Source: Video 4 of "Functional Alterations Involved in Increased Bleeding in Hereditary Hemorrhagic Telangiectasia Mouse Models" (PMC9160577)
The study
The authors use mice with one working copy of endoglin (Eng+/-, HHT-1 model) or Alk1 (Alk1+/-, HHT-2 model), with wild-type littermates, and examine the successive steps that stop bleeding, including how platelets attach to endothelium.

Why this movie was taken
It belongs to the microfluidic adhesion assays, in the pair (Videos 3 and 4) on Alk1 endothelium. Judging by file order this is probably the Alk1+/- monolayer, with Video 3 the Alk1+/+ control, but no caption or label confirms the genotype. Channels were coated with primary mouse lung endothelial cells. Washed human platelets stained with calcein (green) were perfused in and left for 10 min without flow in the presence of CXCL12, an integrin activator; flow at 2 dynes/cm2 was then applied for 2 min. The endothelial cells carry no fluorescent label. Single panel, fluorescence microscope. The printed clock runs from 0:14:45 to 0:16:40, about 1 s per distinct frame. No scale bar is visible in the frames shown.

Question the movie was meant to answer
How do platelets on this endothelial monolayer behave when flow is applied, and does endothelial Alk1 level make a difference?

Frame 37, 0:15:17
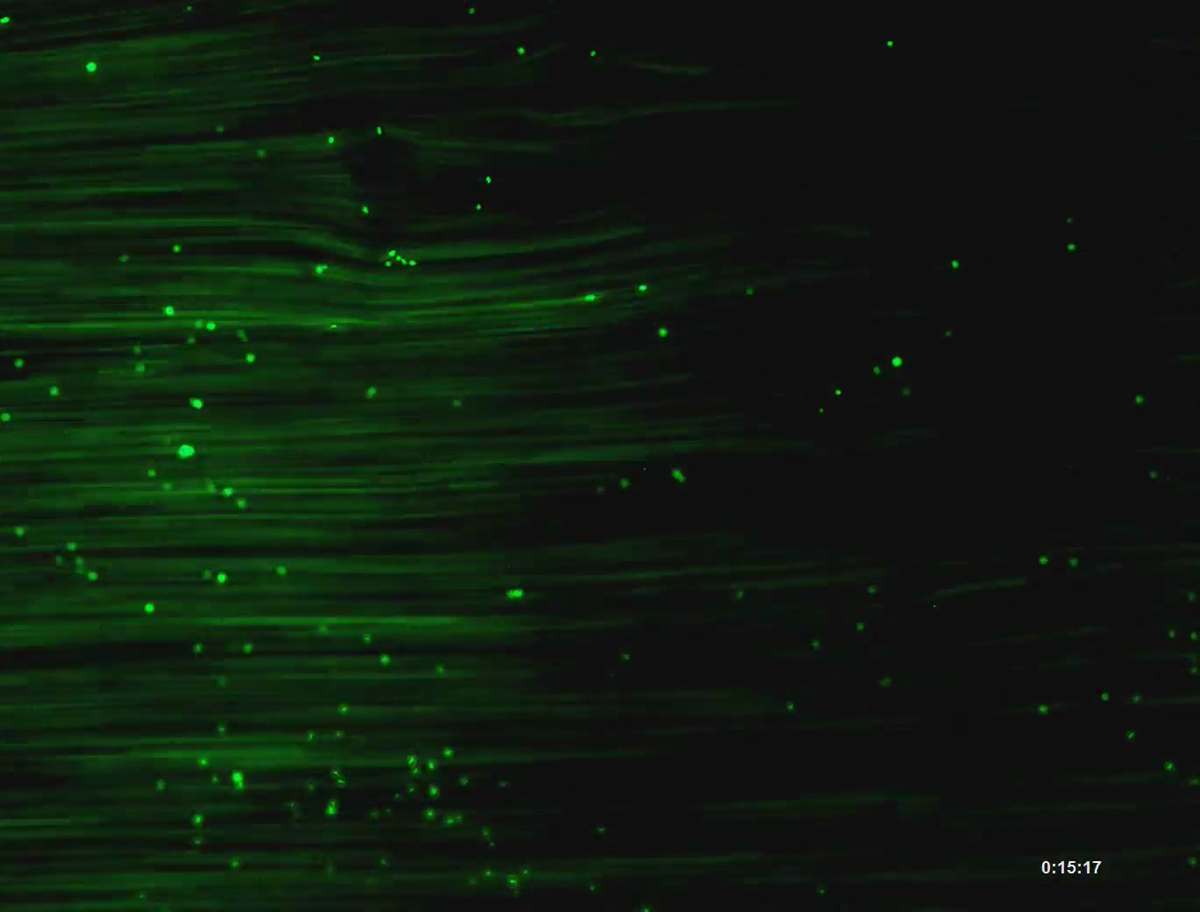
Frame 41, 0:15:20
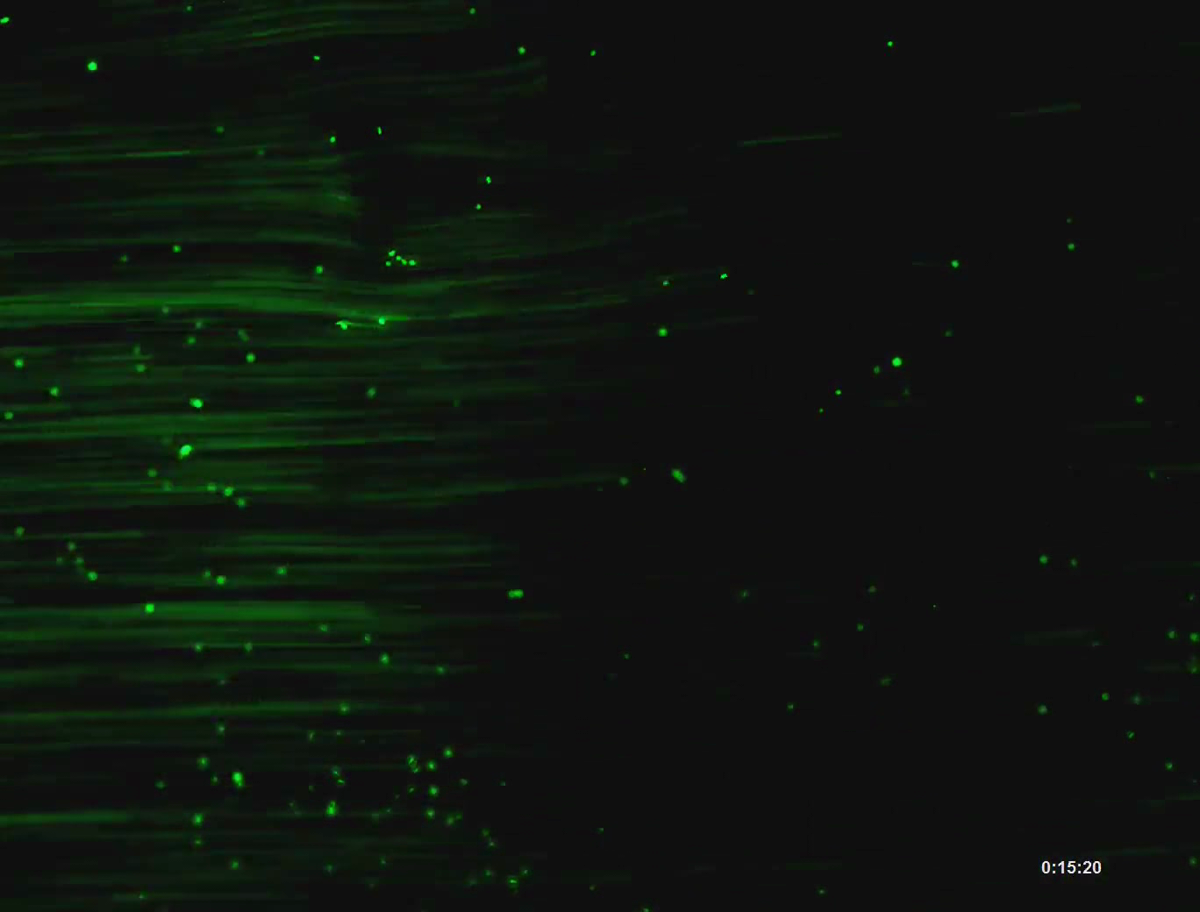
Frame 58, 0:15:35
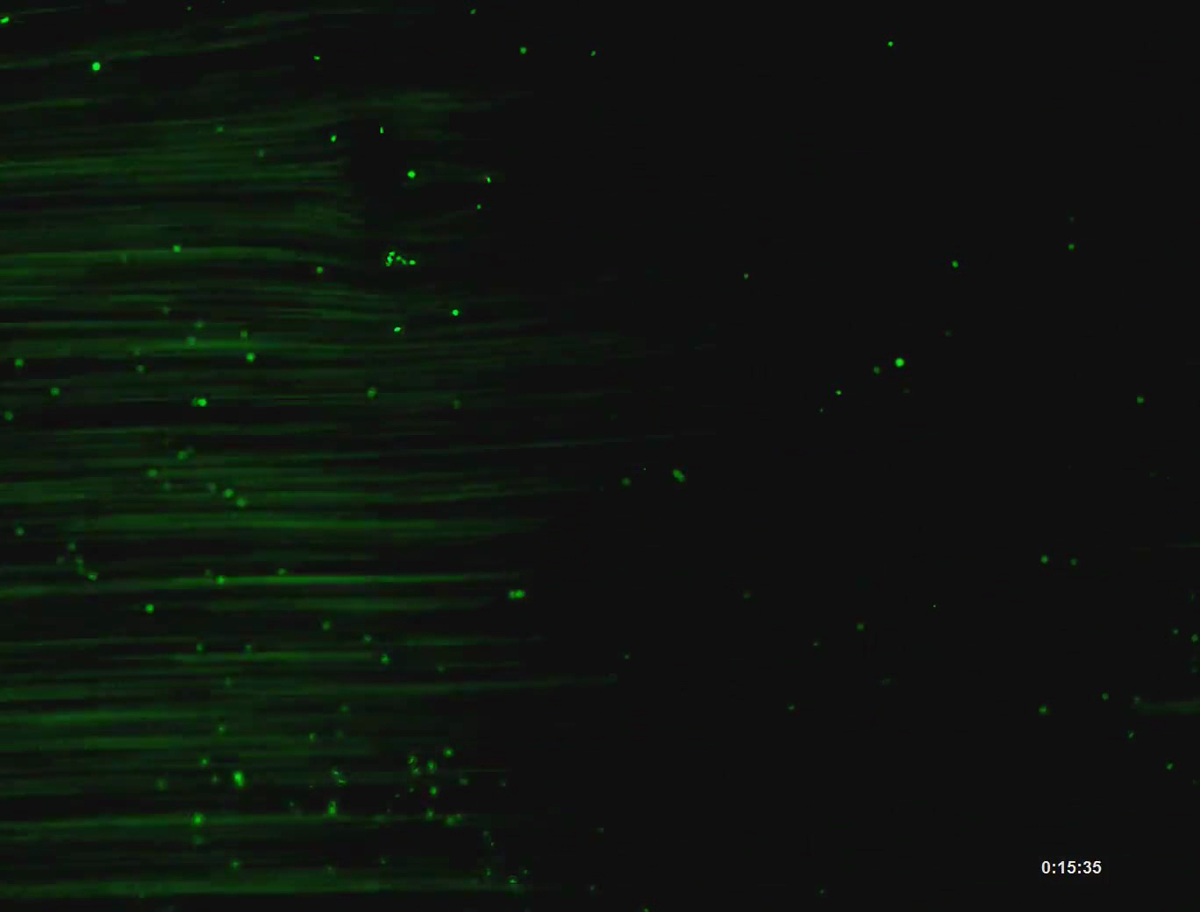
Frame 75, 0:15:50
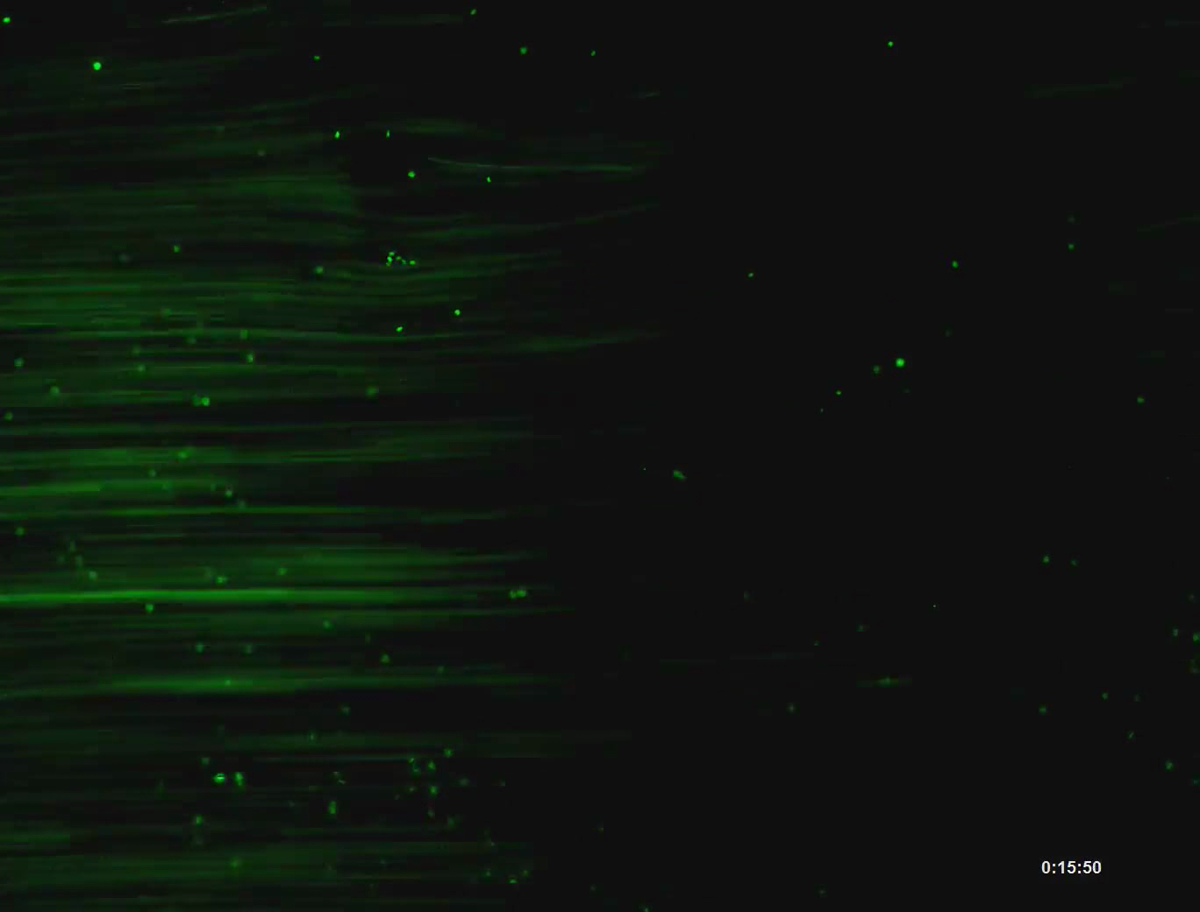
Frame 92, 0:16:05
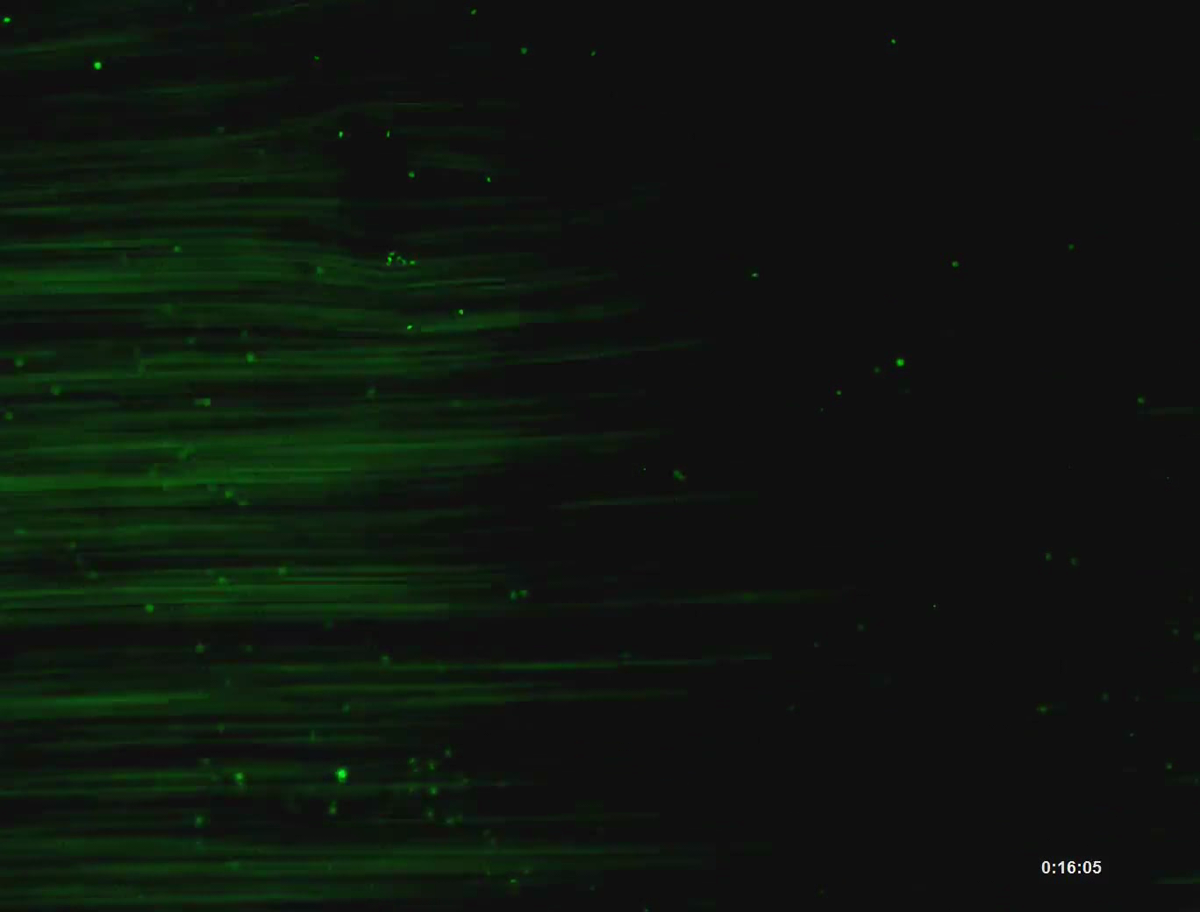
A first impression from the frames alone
The most conspicuous slides and recaptures fall along one narrow lane of endothelium. Seen: the two companions downstream of the small cluster (0:15:17 onward), the bright pair that slides below the cluster (0:15:20 to 0:15:24), the hotspot of 0:16:09 to 0:16:20, its slide at 0:16:22 and the final creep of the chain lie roughly on one slightly inclined line parallel to local flow. Elsewhere attached platelets mostly hold, creep by about a body width, or leave. The notes treat these as separate events. Inference: the lane may contain something on which platelets can slide and be caught again, such as a VWF string, a retraction fibre, a loose membrane sheet or an endothelial cell border. The plain alternative is hydrodynamic: fluid squeezed around the obstacle delivers more platelets and pulls harder along this streamline. Either would make slip a property of place rather than of the platelet.

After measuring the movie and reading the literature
Platelets slide in step, perhaps on one thread
In one of four movies, a few platelets that seem to slide one after another along a single lane of endothelium often move in step, up to almost 300 pixels apart, as if strung on one unseen thread that slips, catches and slips again in the flow.

No stain, enzyme or visible line proves a strand here, and the behaviour was found in 1 of 4 movies. Within those limits, the first reader's lane is real. Moving compact spots visited 783 pixels along it, against a median of 3 and at most 186 on any separate streamline; 12 of 16 automatic hop candidates lie on it. The lane also carries the most platelet traffic, though a streamline 30 pixels away with about 70% of that traffic had only 50 visits.

The proposed reasons, a rail or a faster streamline, treat the platelets as independent. Tracking suggests that several are not. Two neighbours, C and E, agreed in 3 of 3 steps (49.0 and 49.9 pixels in the first). Platelets B and C, almost 300 pixels apart, agreed within 3 pixels in 4 of 9 intervals in which either moved more than 5 pixels, for instance 39.7 and 38.9, then 18.2 and 20.2. At frame 112 both, and the bright clump, advanced 77-78 pixels, C being read by eye. Five intervals disagreed: two before the pair began moving together, two right after the large slip and one at the end. Even so, their spacing stayed at 284-295 pixels from frame 41 to 120 while both travelled about 190.

The better test is the quiet minute between slips. There B and C shared small advances and recoils, with correlation 0.85, against at most 0.51 with 14 control platelets. A comparison blind to the lane put this pair first by Pearson correlation among 3,986. The clump platelet, A, was coupled more loosely (0.36 by hand tracking, 0.60 with C automatically). A platelet beside the path stayed put; one on its downstream extension held until a 5.8-pixel shift at frame 129.

So for at least B, C and E, slip seems to belong neither to the place nor to the single platelet, but to something carrying them: most simply a thin unstained strand, about 0.8 likely. Its material is untested. Washed human platelets form VWF strings on human endothelium at 2.5 dyne/cm2 (PMC5742325), but mouse VWF is a poor ligand for human platelets (background knowledge). Brightness at the hotspot rose fourfold before the large slip, yet two other peaks brought no slide, so release under load is only a suggestion.

Of the other movies only Video 3 was a fair negative. The source paper reports bulk retention only; its Supplementary Figure S3 suggests this field is the Alk1+/+ control, so no genotype reading is warranted. Platelets on strings are known; what is added is a live, partly step-matched slip in one field.

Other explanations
1. Hydrodynamic lane acting on independent platelets, about 0.1. For: the lane has the highest platelet traffic, with a sharp dark edge; the visit count was not formally divided by traffic. Against: it does not predict equal steps in the same second, kept spacing or shared recoil. It may still load the strand.
2. Independent platelets sliding on a fixed string or cell border, about 0.08. For: 5 of 9 B-C intervals differ and A moves partly alone. Against: conserved spacing and the hold correlation of 0.85.
3. Stage jump, dropped frame or flow pulse, about 0.01. Controls moved at most about 1.6 px at the slide frames. A flow pulse could trigger slips but would not pick this line alone.
4. Mistaken identities in tracking, about 0.01 as a full explanation. Links at the largest jumps are inferred, but the hold correlation does not use them.

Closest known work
Nearest opened: PMC5742325 (keyword passages): washed human platelets over TNF-alpha-stimulated HUVEC at 2.5 dyne/cm2 form platelet-VWF strings, abolished by ADAMTS13. Same: platelet type, endothelium, near-equal shear. Differs: human endothelium, TNF, fixed and stained. Left as new here: live, step-matched slip and recapture of a few platelets on mouse endothelium, with no proof of VWF.
PMC8652131 (keyword passages): VWF strings on HUVEC, transient, anchored by an unknown mechanism; no lockstep motion in the passages.
PMC3612042 (keyword passages): endothelium-anchored VWF strings, including from lung microvascular cells; complement study.
PMC12687593 (opening only): simulated VWF-platelet aggregates.
The search was limited to open-access titles and abstracts; older video work on VWF strings may describe this motion.

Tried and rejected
- Stage drift, repeated frames, global jolts: rejected.
- Unrestricted tracking gave apparent hops off the lane, many where moving streaks cross; these were not inspected one by one, so a few true off-lane slides are possible.
- Traffic as the only cause: disfavoured, not excluded.
- Direct view of a strand: nothing seen; compression blocks limit this.
- Automatic hop-pair search recovered only one known shared step (frame 45), so its zeros elsewhere are weak; the step-correlation test, which does recover the known pair, was used instead.
- Video 3 candidate pair: tracking jump.
- Pooled slide test (r 0.91, rms difference 5.6 px, permutation p about 0.001): hand-linked, secondary.

